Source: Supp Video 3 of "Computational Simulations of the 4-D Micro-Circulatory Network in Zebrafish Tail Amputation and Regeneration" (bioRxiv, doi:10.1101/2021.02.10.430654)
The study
The authors cut the tail of zebrafish embryos about 100 µm from its distal end at 4 days post fertilization, image vessels and blood flow over the following 3 days, and build computer models of flow and wall shear stress in the tail vessels.

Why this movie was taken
It records circulation in the tail at 1 day post amputation (printed "1 dpa"). The line is Tg(fli1:eGFP; Gata1:ds-red); only the dsRed channel, printed "dsRed", is shown, in greyscale. Bright spots are dsRed-labelled blood cells, mostly erythrocytes; vessel walls (eGFP) are not shown. Single panel, with a white arrow labelled "Tail Amputation" at the right. According to the paper, the tail network comprises dorsal aorta, posterior cardinal vein, segmental vessels and dorsal longitudinal anastomotic vessel; none is labelled in the frames. Blood-cell movies were taken on an inverted microscope with a CCD camera; 20 frames per second is given for velocity analysis, but this file's playback rate relative to real time is unsure. No clock or scale bar.

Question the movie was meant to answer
Where and how do blood cells move through the tail vessels near the cut and farther from it, one day after amputation?

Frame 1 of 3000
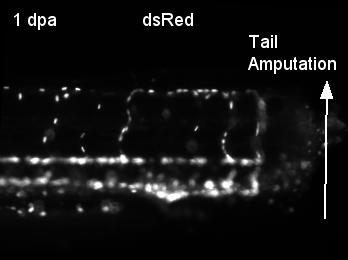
The zebrafish tail circulation is a loop: the dorsal aorta carries blood toward the tail tip and the caudal end of the posterior cardinal vein returns it toward the heart. In each segment, arterial segmental vessels carry blood up from the aorta to the dorsal longitudinal anastomotic vessel, and venous ones drain it back to the vein. The cut removed the distal turn of this loop, so the experiment asks how blood is routed through what remains one day later.

Gata1-driven dsRed marks mainly erythrocytes, so vessels appear only where cells fill them. Judging by position, the upper densely filled trunk vessel is the aorta and the lower, broader, uneven one is the vein. Erythrocytes sit singly or in short files in the narrow segmental vessels and line the dorsal vessel. Near the stump, a column of cells joins the aorta to the vein, suggesting that a distal arteriovenous connection exists, while another column rises to the dorsal vessel. Beyond them lie only faint scattered spots, perhaps cells trapped in wound tissue or autofluorescence, with no filled vessel. Some of the bright clusters along the vein could be blood cells held in the caudal hematopoietic tissue. One frame cannot show which cells are moving, or in which direction.

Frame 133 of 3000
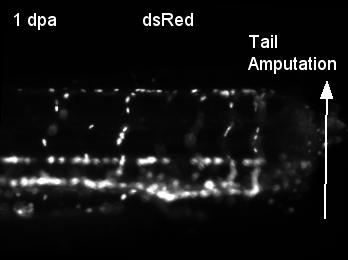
Blood is still circulating through the shortened tail a day after the cut. Erythrocytes redistribute in the aorta, vein, dorsal vessel and segmental vessels, while their routes stay the same. Gaps and clumps along the aorta keep changing, so the cells are being carried, not lodged, although these views are too far apart to follow one cell or read its direction.

Several segmental files, including one mid-tail and one near the stump, continue past the aorta to the vein, as expected of venous segmental vessels. The sparser vessels between them, one with a cell at the aortic roof, are probably arterial. The earlier reading of the column nearest the stump as an aorta-to-vein shunt is therefore less certain, because a venous segmental vessel passing beside the aorta would look similar.

Some bright cells along the vein hold their positions, supporting retention in hematopoietic tissue. The faint spots beyond the stump also stay put, with no sign of perfusion there.

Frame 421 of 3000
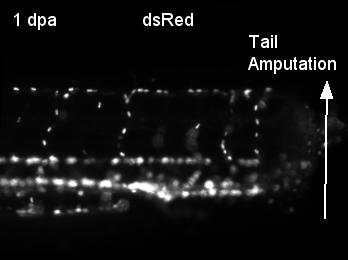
Blood keeps perfusing the same shortened network, but delivery to its branches is uneven. Erythrocytes repeatedly reshuffle in the aorta and vein, and the segmental files stay perfused right up to the stump. The links that drop from aortic level to the vein fill and empty: the two nearest the stump carried dense columns for much of the interval and are now almost empty, while cells still sit in the segmental vessels above them and at the aorta's distal end. Such gaps probably reflect chance spacing of erythrocytes at branch points rather than vessel closure. They leave the shunt question open.

Blurred cells come and go between the sharp segmental files, probably in segmental vessels on the other side of the body, out of focus. Below the vein, farther from the cut, changing files of cells reveal another perfused channel, of unclear identity. Bright cells along the vein stay put, and the tissue beyond the stump remains unperfused. Flow direction is still unresolved.

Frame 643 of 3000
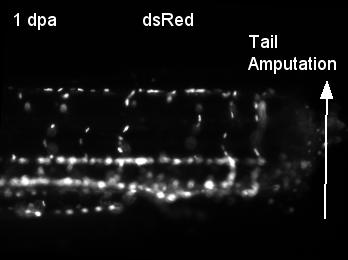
The two links nearest the stump have refilled, so their emptiness earlier was a gap in erythrocyte supply, not closure. The more proximal one now carries a dense column that bends continuously into the vein, while the segmental vessel above holds only a few spaced cells. That vessel carried a dense file shortly before, then thinned as the link filled, so the column is best read as the same file arriving late and bunching up in the wider, slower stretch between aorta and vein. A direct aorta-to-vein shunt is not needed to explain it. The link at the aorta's end, refilled intermittently over this interval, may work the same way.

Farther from the cut, single cells reappear at one spot on the aortic roof, with only occasional cells above, fitting an arterial segmental vessel receiving erythrocytes intermittently. Its venous-type neighbours keep longer files, possibly because cells travel more slowly there. The tissue beyond the last segmental vessel still shows no perfused vessel.

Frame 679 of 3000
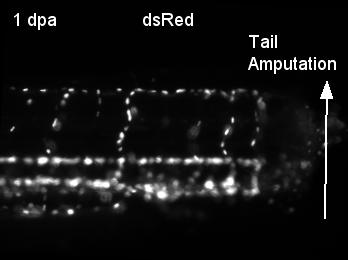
Flow direction can now be read: the aorta carries blood toward the stump. One dense clump of erythrocytes moves steadily along it from the mid-tail venous segmental vessel almost to the proximal link, with a gap in the cells running ahead of it.

The segmental circuit is running too. In the arterial vessel just proximal to that link, a cell climbs from the aortic roof to mid-height while another ahead of it nears the dorsal vessel, and a new cell then appears at the aortic entrance. In the mid-tail venous vessel, files descend from the dorsal vessel past the aorta. They travel at least as fast as the arterial cells, so my suggestion that slow transit makes them longer looks wrong; more cells probably converge there.

The proximal link's dense column clears from its aortic end first, while cells remain where it meets the vein. This follows the gap that had opened in the segmental file above, as expected if that file supplies the link, and a new dense file is already building there. The terminal link keeps a moderate supply. No cell travels into the tissue beyond them.

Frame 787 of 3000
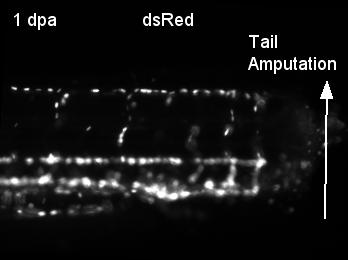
The tail is running its full segmental circuit, with the supply and return sides now distinguishable in neighbouring vessels. In the arterial segmental vessel just proximal to the mid-tail venous one, a pair of erythrocytes enters at the aortic roof, climbs through mid-height and nears the dorsal vessel within about 50 frames. No others follow until late in the interval; one of these is now at mid-height. Such sparse entry probably reflects how few cells the narrow side branch draws from the aortic stream.

The mid-tail venous vessel returns cells in denser groups. One passes aortic level, then appears as a curved clump bending into the vein toward the trunk, and a second follows. This supports headward venous return.

Near the stump, both outlets fill together at one point, each after a file has descended the segmental vessel above it, so simultaneous filling does not require a common aortic feed. A blurred column briefly fills beside the most distal segmental vessel, probably a contralateral vessel. No cell moves into the tissue beyond.

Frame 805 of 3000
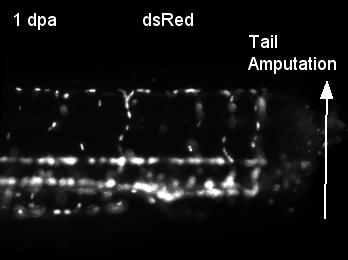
The tail runs its arterial and venous segmental vessels in parallel, and both stump-side segmental files now show their direction. In the arterial vessel beside the mid-tail venous one, a cell climbs from mid-height almost to the dorsal vessel and another enters behind it. Meanwhile the venous clump drops past the aorta, and cells from both sides of the dorsal vessel merge into a Y above it, supporting convergence as the source of its denser files.

Cells also descend in the two segmental vessels nearest the stump, so these are return routes. A blurred column beside the last rises, suggesting a contralateral arterial vessel. The proximal link empties at its aortic end after the file above it had thinned, and a segmental cell descends to the same junction. A gap in the aortic stream happens to pass then, but the link is explained by segmental return alone. Cells advance in uneven steps, perhaps from the heartbeat or uneven frame timing.

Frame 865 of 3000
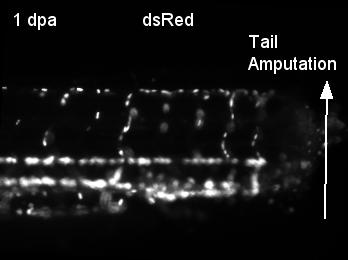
Blood reaches the dorsal vessel and returns at different speeds in neighbouring segments. In the arterial vessel next to the mid-tail venous one, single erythrocytes climb from the aortic roof, one almost to the dorsal vessel and the next following to upper height. The mid-tail venous file descends faster, crosses the aorta and packs where it joins the vein, with another file already halfway down. The next venous vessel toward the trunk also drains, but its cells descend at about two-thirds of the arterial pace, so return speed differs between vessels, perhaps with calibre or shared inflow.

Arterial cells slow twice while these venous cells keep moving, which favours damped heartbeat pulsation over the uneven frame timing I considered. A blurred cell rising beside the mid-tail venous file suggests a contralateral arterial vessel.

At the stump, the terminal link stays supplied and ends densely filled, while the proximal link thins, though a long segmental file is descending toward it.

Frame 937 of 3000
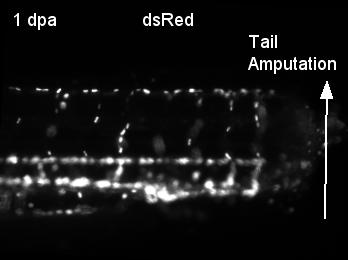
The tail delivers blood in pulses but returns it more smoothly. In the arterial segmental vessel beside the mid-tail venous one, an erythrocyte leaves the aortic roof, creeps up, jumps to mid-height and slows again as another enters below. Over the same period a cell in the next venous vessel toward the trunk runs quickly down its upper stretch and then slowly along the rest, without the arterial start-and-stop. A change at that point along the vessel suggests wider calibre or added inflow below, rather than the heartbeat, while the arterial rhythm fits pulsatile drive that is damped before the venous side.

The mid-tail venous vessel passes two successive files into the vein, and its upper part is now nearly empty, probably a gap in cells arriving from the dorsal vessel.

At the stump, the proximal link refills as the segmental file reaches it, confirming that vessel's contribution. The link stays populated after the file thins, as expected if cells slow down inside it. The terminal link remains perfused. Beyond it no cell leaves the dorsal vessel for the wound, but one blurred cell that had sat still near aortic level begins to creep away.

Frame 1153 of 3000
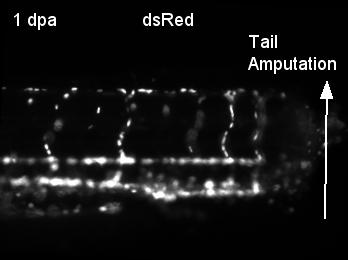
The first blood cell seen to cross toward the wound leaves the tip of the dorsal vessel. Late in the interval, one erythrocyte passes the last segmental vessel, turns downward and starts along a blurred, otherwise cell-free path nearer the cut. Circulation therefore extends farther than the filled vessels suggested, through a channel that admits cells rarely. Lower down, a blurred cell that had been lodged near aortic level has crept toward the vein, probably in the same outflow.

Elsewhere, segmental return fills and empties in bouts while aortic supply continues. In the vessel feeding the proximal link, a long file descends to the aorta before the link fills densely. The link has now nearly emptied although the aorta beside it is well stocked and another file reaches aortic level, which fits segmental return, not an open aortic shunt. The terminal link also thins despite cells in the adjoining aorta.

The mid-tail venous vessel refills, confirming its emptiness as a supply gap. The next one toward the trunk also gains cells, while their arterial neighbour still carries only isolated climbing cells. One bright cell along the vein nearer the stump remains held.

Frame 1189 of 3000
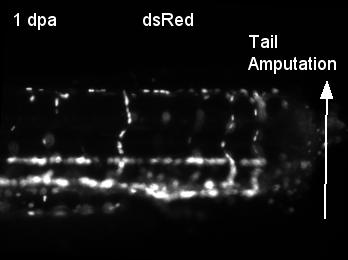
Blood is now entering the tissue nearer the wound one cell at a time. The erythrocyte that left the dorsal vessel's tip continues down beyond the last segmental vessel, and a second follows it from the same tip late in the interval. Both move far more slowly than cells in the segmental vessels, as expected of a narrow or high-resistance channel.

Each heartbeat's push reaches the rest of the network. A gap between erythrocytes runs along the aorta from the mid-tail venous vessel, slows, then speeds up and passes the proximal link. A lone cell descending in the next venous vessel toward the trunk starts fast and then slows, though cells there also slow with position, so it is a poor test of pulsation.

Two cells in the neighbouring arterial vessel reach the dorsal vessel and leave it nearly empty, while merging cells above the mid-tail venous vessel rebuild its file down past the aorta.

At the stump, the proximal link fills as the segmental file descends into it, and stays dense while that file thins, again supporting segmental return as its source. The terminal link refills too. A blurred oblique column briefly spans aorta to vein farther from the cut, possibly a contralateral venous vessel.

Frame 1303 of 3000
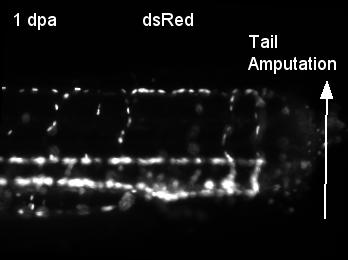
Two erythrocytes descend the sparse channel between the last segmental vessel and the wound edge. The first reaches aortic level by the end of the interval, and the second trails in the upper part. They take well over 100 frames for a distance that segmental cells cover in 60 to 80, and they blur as they sink, probably because the channel runs out of the focal plane.

Each venous segmental vessel is fed in bouts from the dorsal vessel. The mid-tail file runs across the aorta and bends into the vein, its last dense cells pass through the link, and the vessel is left nearly empty before new erythrocytes descend past mid-height. The dorsal vessel between there and the stump becomes densely packed at the same time, so more cells probably await return.

In the neighbouring arterial vessel, one cell leaves the aortic roof and climbs about three-quarters of the way before another appears at the entrance. That rhythm fits pulsatile drive. The next venous vessel toward the trunk passes spaced cells, then a fresh file; below it, two blurred columns briefly converge on the vein, perhaps the returns from left and right sides.

At the stump, the terminal link becomes and stays dense while the segmental vessel above carries only spaced cells. An aortic contribution there is possible, but slower transit could also pack cells.

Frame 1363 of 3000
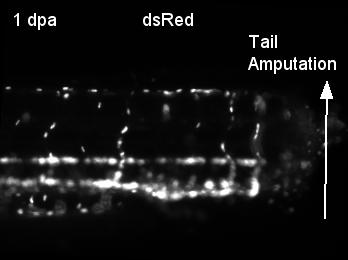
The mid-tail venous vessel now returns the cells packed in the dorsal vessel, so flow there runs headward from the stump side. Packed erythrocytes turn continuously into the venous vessel's top, descend as a lengthening file, cross the aorta and collect in the vein; its upper end is thinning again. Part of this supply probably comes from an arterial segmental vessel between there and the stump, where one cell climbs from the aortic roof towards the dorsal vessel and another follows.

Beyond the mid-tail venous vessel, the arterial neighbour's cell surges to mid-height, creeps and quickens again, consistent with pulsatile drive. The next venous vessel toward the trunk drains one file and receives another.

Near the wound, the two cells in the distal channel come to rest together, the first at aortic level and the second higher up. Simultaneous arrest of separated cells suggests that the leading cell plugs a narrow passage and stops flow behind it.

Both stump links thin. The terminal link loses cells at its aortic end while the adjoining aorta is well stocked, which weakens a steady aortic feed; cells persist only at its venous bend. Below the vein, a cell appears to travel tailward and rise to it, suggesting that this channel drains into the vein.

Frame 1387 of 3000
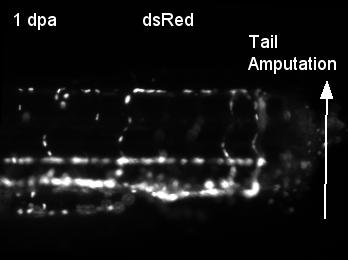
The dorsal vessel keeps delivering cells to the mid-tail venous vessel. Spaced erythrocytes arriving from the stump side gather into a packed file and turn down its top. They descend faster there than the cells lower down, which could explain why files bunch near the aorta. In the vein below, the previous clump moves trunkward, leaving a gap just stumpward of the junction and directly showing headward return.

The next venous vessel toward the trunk returns a pair at under half that pace, while more cells converge at its top. In the arterial vessel between them, a cell climbs almost evenly to mid-height, an interval too short to show a full cycle of the pulsation. Two blurred columns drop from aortic level to the vein, probably contralateral returns.

At the stump, an elongated file descends the last segmental vessel to the aortic level and the terminal link fills, so segmental return probably feeds this link too. Out-of-focus cells in the channel below the vein move tailward and then upward, supporting drainage into it. The two cells in the distal channel stay arrested, so flow there has stopped for now.

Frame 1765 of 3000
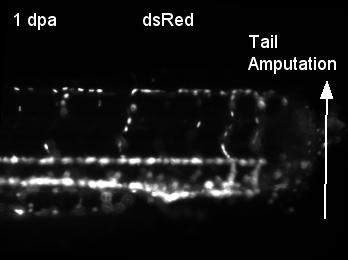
The distal channel reopens. The two cells arrested there start moving again almost together. The leading one passes down from aortic level into a small plexus beside the vein; the second takes its place at aortic level, waits and follows. A third erythrocyte leaves the dorsal vessel's tip and, while the cell ahead is waiting, it too halts, rocking in place. The late rounded cell just beyond the last segmental vessel is this third cell. Arrests and releases shared along the line point to a single narrow path in which each cell can block those behind.

Farther from the cut the tail keeps its routes and flow pattern. The mid-tail venous vessel stays populated, packs its lower half with a long file of erythrocytes, then returns to spaced cells while the dorsal vessel at its top remains stocked. Its arterial neighbour repeatedly shows a cell at the same spot on the aortic roof, and twice none, so cells probably pause at this entrance before climbing rather than lodging there.

At the stump, the terminal link's dense venous bend persists through much of the interval, then clears despite cells in the adjoining aorta. Those erythrocytes were therefore delayed, not trapped. The proximal link is filled beneath a long segmental file, again fitting segmental return.

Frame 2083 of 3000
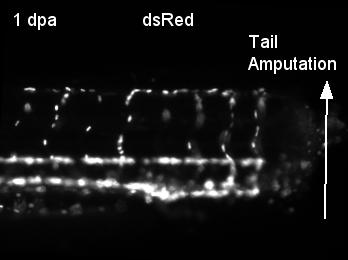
Single cells continue to trickle through the distal channel. The third erythrocyte, the rounded one beyond the last segmental vessel, stays halted and rocks in place while the cell ahead waits in the plexus; once that cell moves on, the third descends past mid-height, pauses at aortic level and also enters the plexus. The blurred cell that has crept along below finally merges with the vein. The path therefore connects the dorsal vessel's tip to the vein, closing a sparse loop nearer the wound.

The rest of the tail sustains continuous supply and bursty return. The mid-tail venous vessel stays populated, yet its final stretch between aorta and vein fills, thins, refills and is now nearly empty beneath a packed group of erythrocytes at aortic level. The next venous vessel toward the trunk gains a spaced file, while the arterial vessel between them carries only one or two cells at a time.

Below the vein, a file extends tailward, later forms an oblique column reaching the vein near the mid-tail junction, and then largely clears, strengthening the case for drainage there.

At the stump, the terminal link stays dense through mid-interval even when the segmental vessel above is sparse, then thins; aortic input or slow transit could explain this. One bright cell along the vein remains held.

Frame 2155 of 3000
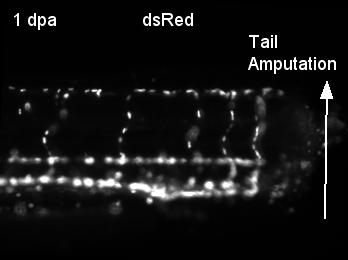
The arterial segmental vessels keep supplying the dorsal vessel in pulses. Beside the mid-tail venous vessel, two climbing erythrocytes slow together early on. A pair entering behind them then advances evenly to upper height and surges into the dorsal vessel at the end, leaving the artery empty. Synchronized slowing of separate cells fits heartbeat drive. The next venous vessel toward the trunk returns its cells without a matching surge, so damping probably varies with timing or path.

The packed group in the mid-tail venous vessel crosses the aorta and refills the last stretch into the vein. That stretch breaks, refills and thins again, as expected of grouped return.

At the stump, the terminal link refills and its venous bend stays dense. Beyond the last segmental vessel, elongated cells appear repeatedly in line with the dorsal vessel. Most turn back headward, probably having come up the contralateral artery, but one continues outward and becomes the fourth to enter the distal channel. Cells that crossed earlier now crowd together in the plexus beside the vein. The tip of the dorsal vessel is therefore a branch point at which nearly all cells turn back and a rare one goes on toward the wound.

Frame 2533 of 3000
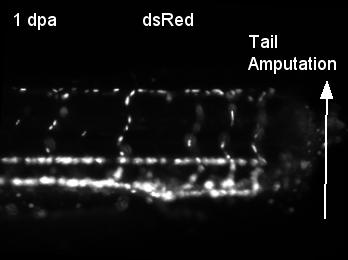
Erythrocytes complete the distal loop. Earlier entrants reach the vein beside the terminal link's bend one after another, while a fifth cell leaves the dorsal vessel's tip behind the fourth. When the fourth stops at aortic level the fifth halts higher up, and both move on together later, again as if they share one narrow path. The fifth has now reached aortic level.

The main circuit is unchanged, and its venous vessels differ in how continuously they are supplied. The mid-tail venous vessel always contains erythrocytes reaching it from the dorsal vessel, yet its last stretch into the vein fills, nearly clears and refills densely. The next venous vessel toward the trunk briefly loses almost all its sharp cells before a new group occupies it, while the arterial vessel between them again holds only one or two.

Nearer the stump, blurred cells beside a sharp arterial segmental vessel line up with an oblique link that repeatedly fills between aorta and vein. This supports a contralateral venous return there, with left and right vessels of one segment probably having different identities.

Long files recur in the last segmental vessel, but the terminal link is also dense when that file is absent, so its source remains mixed or uncertain. Cells just beyond that vessel form an oblique line into its top, as most cells at the dorsal tip drain back there.

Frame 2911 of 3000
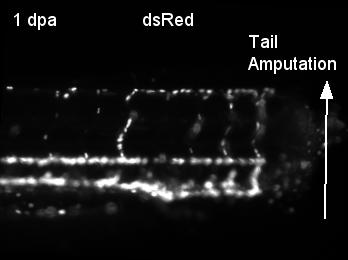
The tail still recirculates blood through the same routes, and the mid-tail venous vessel drains the stump-side dorsal vessel. That stretch is packed while the trunkward stretch holds only scattered erythrocytes, and the next venous vessel toward the trunk has thinned to isolated cells. No cell is seen passing the mid-tail junction headward; the trunkward stretch is supplied instead by the arterial vessel in between, whose cells split in both directions. The mid-tail vessel's lower half now holds a long file, while the last group has reached the vein, leaving the aortic end of its link empty. The arterial vessel still carries one or two cells at a time, with another at the same roof entrance.

At the stump, a blurred column beside the last segmental vessel runs up to the dorsal tip. It is probably the contralateral artery, closing a short loop: up that artery, over the dorsal end and down the last segmental vessel. The terminal link thins, then refills beneath this pair of columns, consistent with segmental return, though an aortic share remains possible.

Nearer the wound, the fifth cell leaves aortic level for the plexus and the fourth merges with the vein. No new cell enters from the dorsal tip, so through-flow there is real but very sparse.

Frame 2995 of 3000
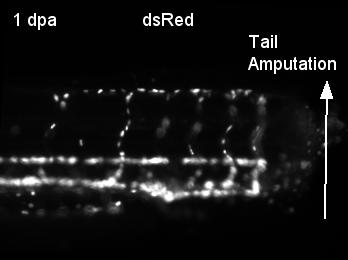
Arterial supply still arrives in pulses. In the arterial vessel beside the mid-tail venous one, an erythrocyte rises from the aortic roof, slows around mid-height, then surges toward the dorsal vessel; a new cell later follows. In the next venous vessel toward the trunk, a descending cell runs fast through the upper stretch and slows below it, and a later cell crosses the same upper stretch equally fast. Slowing tied to one place points to local calibre or added inflow, so this venous slowing is weak evidence for the heartbeat.

The mid-tail venous vessel empties one group into the vein, then delivers another dense column, while dorsal cells keep replenishing it.

Below the vein, what appears to be one cell advances tailward and begins rising near the mid-tail junction, further supporting drainage there.

At the stump, both links are filled again. Cells at the dorsal tip come and go as blurred cells pass up beside the last segmental vessel, fitting a contralateral artery that feeds the tip. Nearer the wound, the fifth cell to take the distal channel closes on the vein, and no new one has entered. Most blood still turns back at the last segmental vessels, with only a trickle going farther.

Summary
The tail runs a shortened circuit in which most blood turns back at the last segmental vessels, while a trickle of single cells already goes farther toward the wound. The aorta carries erythrocytes toward the stump (frame 679). Arterial segmental vessels lift one or two cells at a time to the dorsal vessel, and venous segmental vessels return denser files past the aorta into the vein, which flows headward (787–1387). Flow pulses with a period of about 29 frames, most probably the heartbeat. The speed swing is about 30% either side of the mean in the aorta, slightly less in an arterial segmental vessel, 12–14% in dorsal and venous vessels and 7% in the vein, so it is partly damped.

Two links near the stump fill and thin without lasting closure. The proximal link follows the segmental file above it by about 30 frames and does not follow aortic cell density, so it carries segmental return; the terminal link does so more weakly.

From about frame 1110, five erythrocytes leave the tip of the dorsal vessel, descend a channel beyond the last segmental vessel, pass a small plexus and reach or close on the vein.

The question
The movie largely answers it. Away from the cut, flow is tailward in the aorta, up arterial and down venous segmental vessels, and headward in the vein. Near the cut, cells are returned through the last segmental vessels and both links, and five cells in 3000 frames take the distal channel. A direct aortic share in the terminal link cannot be excluded without vessel walls. Left and right vessels overlap. The recording covers about 100 beats, roughly half a minute to a minute at typical larval heart rates; absolute speeds and wall shear stress cannot be read without a scale. This movie alone cannot show what the cut changed, or whether the distal channel is new.

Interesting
1. The distal channel behaves as a narrow single path: cells take hundreds of frames, and a leading cell that stops at aortic level is matched by arrest of the cell behind (frames 1310–1550, 2330–2400). Transit is certain; plugging is a probable cause. In related work, cutting the tail at 3 days is followed by a new loop joining the dorsal vessel to the vein (PMC8971683), and this study's 2 dpa movie shows dense traffic on a similar distal route, so this may be that loop at its start. Imaging fli1:eGFP in the same fish before and after the cut would separate a new sprout from a surviving vessel.

2. Arterial segmental vessels carry sparse cells (median one in view beside the mid-tail vessel) while the mid-tail venous vessel carries about five. Convergence of dorsal-vessel flow, mainly from the stump side, is directly visible; unequal cell sharing at aortic branches probably adds to it. Cell counts and plasma tracer at each junction would test this.

3. Below the vein, cells drop through short vertical links into a channel, move tailward and rise to the vein near the mid-tail junction (679–1387, 2995). Flow against the direction of the vein suggests a feed at higher pressure than the vein there, perhaps arterial. Angiography could trace it. Some bright cells along the vein stay put throughout, and could be hematopoietic or trapped cells.

